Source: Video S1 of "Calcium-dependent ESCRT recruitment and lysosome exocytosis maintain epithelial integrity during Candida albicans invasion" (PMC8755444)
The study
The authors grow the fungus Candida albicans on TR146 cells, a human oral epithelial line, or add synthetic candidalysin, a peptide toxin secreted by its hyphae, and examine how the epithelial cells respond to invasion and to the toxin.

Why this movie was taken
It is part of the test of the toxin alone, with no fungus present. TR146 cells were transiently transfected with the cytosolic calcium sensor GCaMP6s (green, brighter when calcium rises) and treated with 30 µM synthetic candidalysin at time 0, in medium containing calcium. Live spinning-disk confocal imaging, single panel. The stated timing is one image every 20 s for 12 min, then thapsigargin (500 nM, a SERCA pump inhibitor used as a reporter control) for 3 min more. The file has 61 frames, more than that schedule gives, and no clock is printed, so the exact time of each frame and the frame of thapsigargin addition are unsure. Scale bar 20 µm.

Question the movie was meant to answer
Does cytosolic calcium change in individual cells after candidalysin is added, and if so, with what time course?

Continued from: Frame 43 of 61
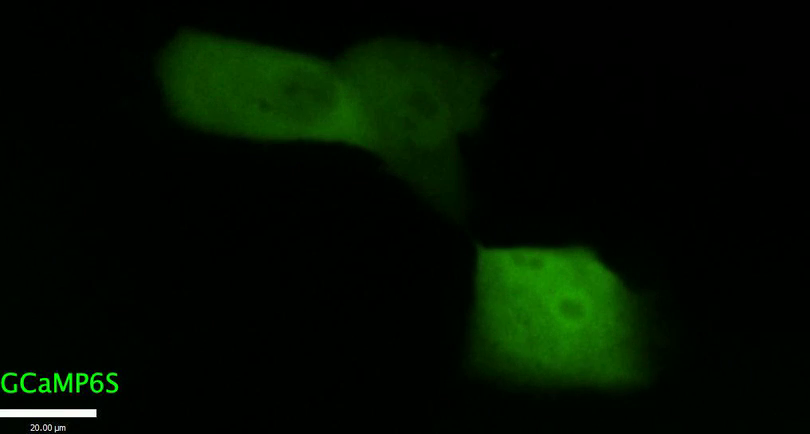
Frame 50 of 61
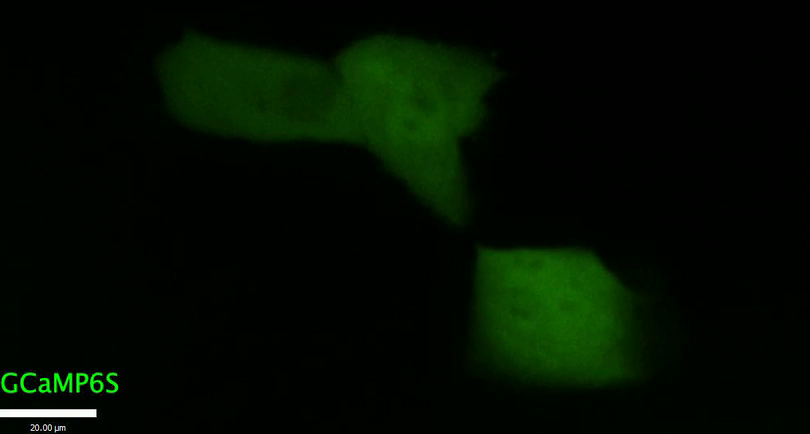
The upper cell empties its cytosol of calcium, rests for about a minute at a level even below the one before its first spike, then starts a seventh rise, which shows that it kept at least much of its sensor; the lower floor may partly reflect sensor loss, bleaching or focus. This rise builds over three frames instead of jumping to saturation, and body and tip brighten together. A slow, even climb suggests an ER leak no longer balanced by uptake, or gradual entry through store-operated channels or candidalysin lesions, more than a regenerative release burst.

The left neighbour and the lower cell meanwhile lose about a quarter to a third of their GCaMP6s signal, so their plateaus are ebbing: supply is probably weakening while clearance continues, though bleaching may add to it.

Thapsigargin now has a likelier place than the one I gave it near frame 37. If all 61 frames span 15 min, frames are 15 s apart and it is due at about frame 49; the dark field between cells also brightens by a small, abrupt and lasting step at frame 47, as adding solution could cause, although this does not identify the drug. The upper cell begins to rise in the very next frame, so SERCA block is a plausible cause. Neither other cell joins in, perhaps because their stores were already partly emptied. Inclusions shift in clarity in the last two frames, so a focus change may contribute, but cannot explain so large a rise.

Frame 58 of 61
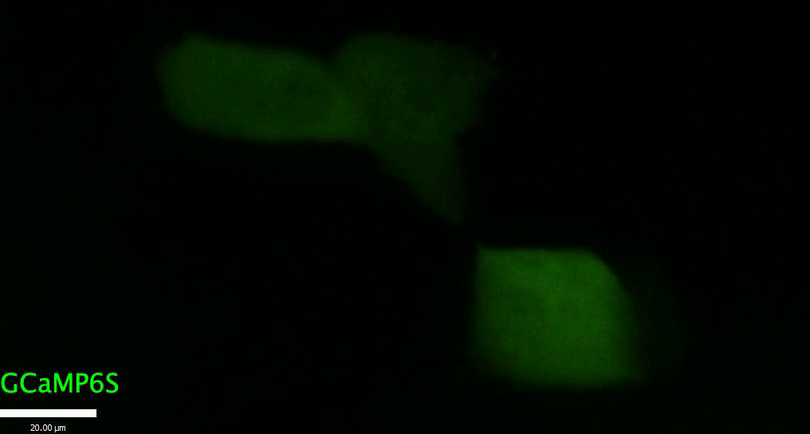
The upper cell's seventh calcium rise ends as a slow hump. GCaMP6s climbs only slightly further for one frame, then sinks gradually over about seven, nominally two minutes or a little less, with body and tip fading together until it is again dimmer than its left neighbour. Its first three peaks lost most of their signal in one frame, so this looks less like a release burst than a dwindling supply cleared by slower export. A passive ER leak with SERCA blocked would give this shape, and the timing allows thapsigargin. However, in other cells with external calcium thapsigargin gives a long plateau (HEK-293, PMC10083721), which is missing here, and neither other cell shows a matching hump. A fading candidalysin leak remains possible.

The lower cell stays well above its early resting level and loses about a fifth of its signal, and the left neighbour slightly less, so in both cells export exceeds supply only a little. Softer inclusions suggest some focus drift, and bleaching may contribute, but neither explains the upper cell's much larger fall, by more than half. Its outline persists, though slow sensor leakage cannot be excluded without another rise.

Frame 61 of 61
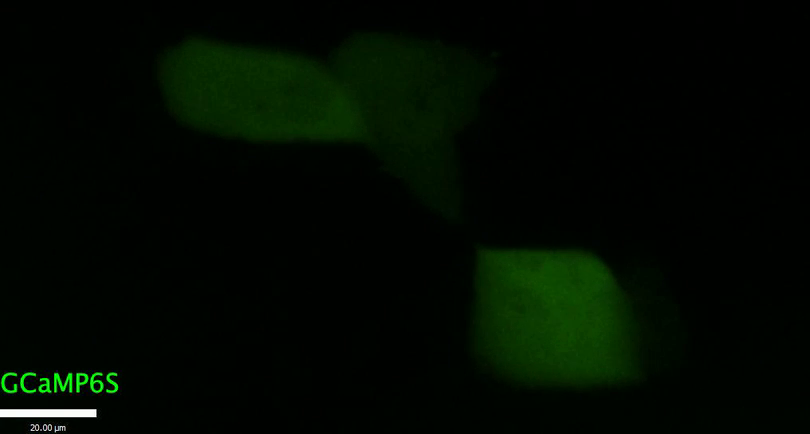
The upper cell finishes clearing its slow seventh load and settles at low calcium, with GCaMP6s slipping slightly further and then nearly levelling off. No eighth rise follows, so supply has probably fallen to what export can match, though without another rise slow sensor loss remains possible. The left neighbour and the lower cell hold their moderate levels within flicker, so they still balance persistent entry or release against export, and bleaching is slight over this interval.

The movie ends without an obvious shared calcium rise that would mark thapsigargin. If the small background step at frame 47 marks its addition, only the upper cell answered, with the slow hump; stores already partly emptied would blunt the others. The plateaus in the left and lower cells began well before that step and would then belong to the toxin phase, but with no logged addition this stays probable, not shown.

The early events are firmer: after a lag of minutes, cells exposed to candidalysin showed calcium rises with very different courses. The fourth cell rose first and weakly, the upper cell spiked repeatedly, the lower cell filled as a wave from the side facing the upper cell, and the left neighbour went from brief local brightenings at one end to a sustained response. That favours cell-specific release and refilling, probably started or fed by local entry, over one steadily widening leak, although intermittent lesions remain possible.

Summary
Epithelial cells keep cytosolic calcium low by exporting it and pumping it into the ER. GCaMP6s shows this balance repeatedly overrun and restored after candidalysin, with a different course in each cell. Times are approximate: 20 s per frame as stated, or 15 s if all 61 frames span 15 min.

After an early dimming, a weakly labelled fourth cell rose first and stayed raised (frames 12–16). The upper and lower cells followed almost together (16–17). The upper cell peaked again near frames 20, 23 and 27, clearing each load within one or a few frames. The lower cell rose again at 24–27. The left neighbour brightened only at its far end at 19–20 and 28; from frame 30 the rise spread from there and became a plateau at 33. From frame 36 the lower cell stayed raised while the upper cell's surges became longer, then slow. At the end the upper cell was low and the other two moderately raised.

Regenerative ER release and refilling, started or fed by local entry, probably explains the spikes and waves; intermittent membrane lesions remain possible.

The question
Partly answered. Calcium clearly changes in individual cells: repeated spikes in the upper cell (17–29), separate transients in the lower (17, 26–27, 36), a late plateau in the left neighbour (from 33, ebbing after 40), and probably a small sustained rise in the fourth cell. A companion movie of toxin-treated cells shows similarly unsynchronised rises.

Causation is not shown here: there is no pre-toxin baseline or vehicle control, and few cells. Saturation hides peak sizes, sparse sampling may miss spikes, and the calcium source is unresolved. Thapsigargin is not marked. A small lasting background step at frame 47, close to the expected frame 49 at 15 s spacing, probably marks its addition; only the upper cell then rises. If so, the events up to frame 46, including both plateaus, belong to the toxin phase.

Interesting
1. The left neighbour's response starts at one place. Its far end, away from the upper cell, brightens briefly twice before a third rise spreads through the cell (19–33). This looks like local leaks or release that fail until one recruits the whole cell. The sequence is clear, its cause is not. Test with fast near-membrane imaging, labelled candidalysin and calcium-free medium.

2. All three lower-cell rises lead from the side facing the upper cell (16, 24–26, 36), near an upper-cell surge, and frame 36 catches the wave front. Yet most upper-cell surges get no reply. Weak coupling limited by refractoriness, or a fixed local leak, could explain both. Moderate confidence in the direction, low in coupling. Test with faster imaging of many cells, gap-junction block and ATP scavenging.

3. The upper cell changes from abrupt spikes to a slow hump (48–58) that begins one frame after the background step. SERCA block fits; exhausted release or altered toxin leak could also do it. Broad rises can follow fast spikes in other cells without thapsigargin (HEK293 lacking STIM1/2, PMC12341962). Test with a logged addition, toxin without thapsigargin and an ER calcium sensor.

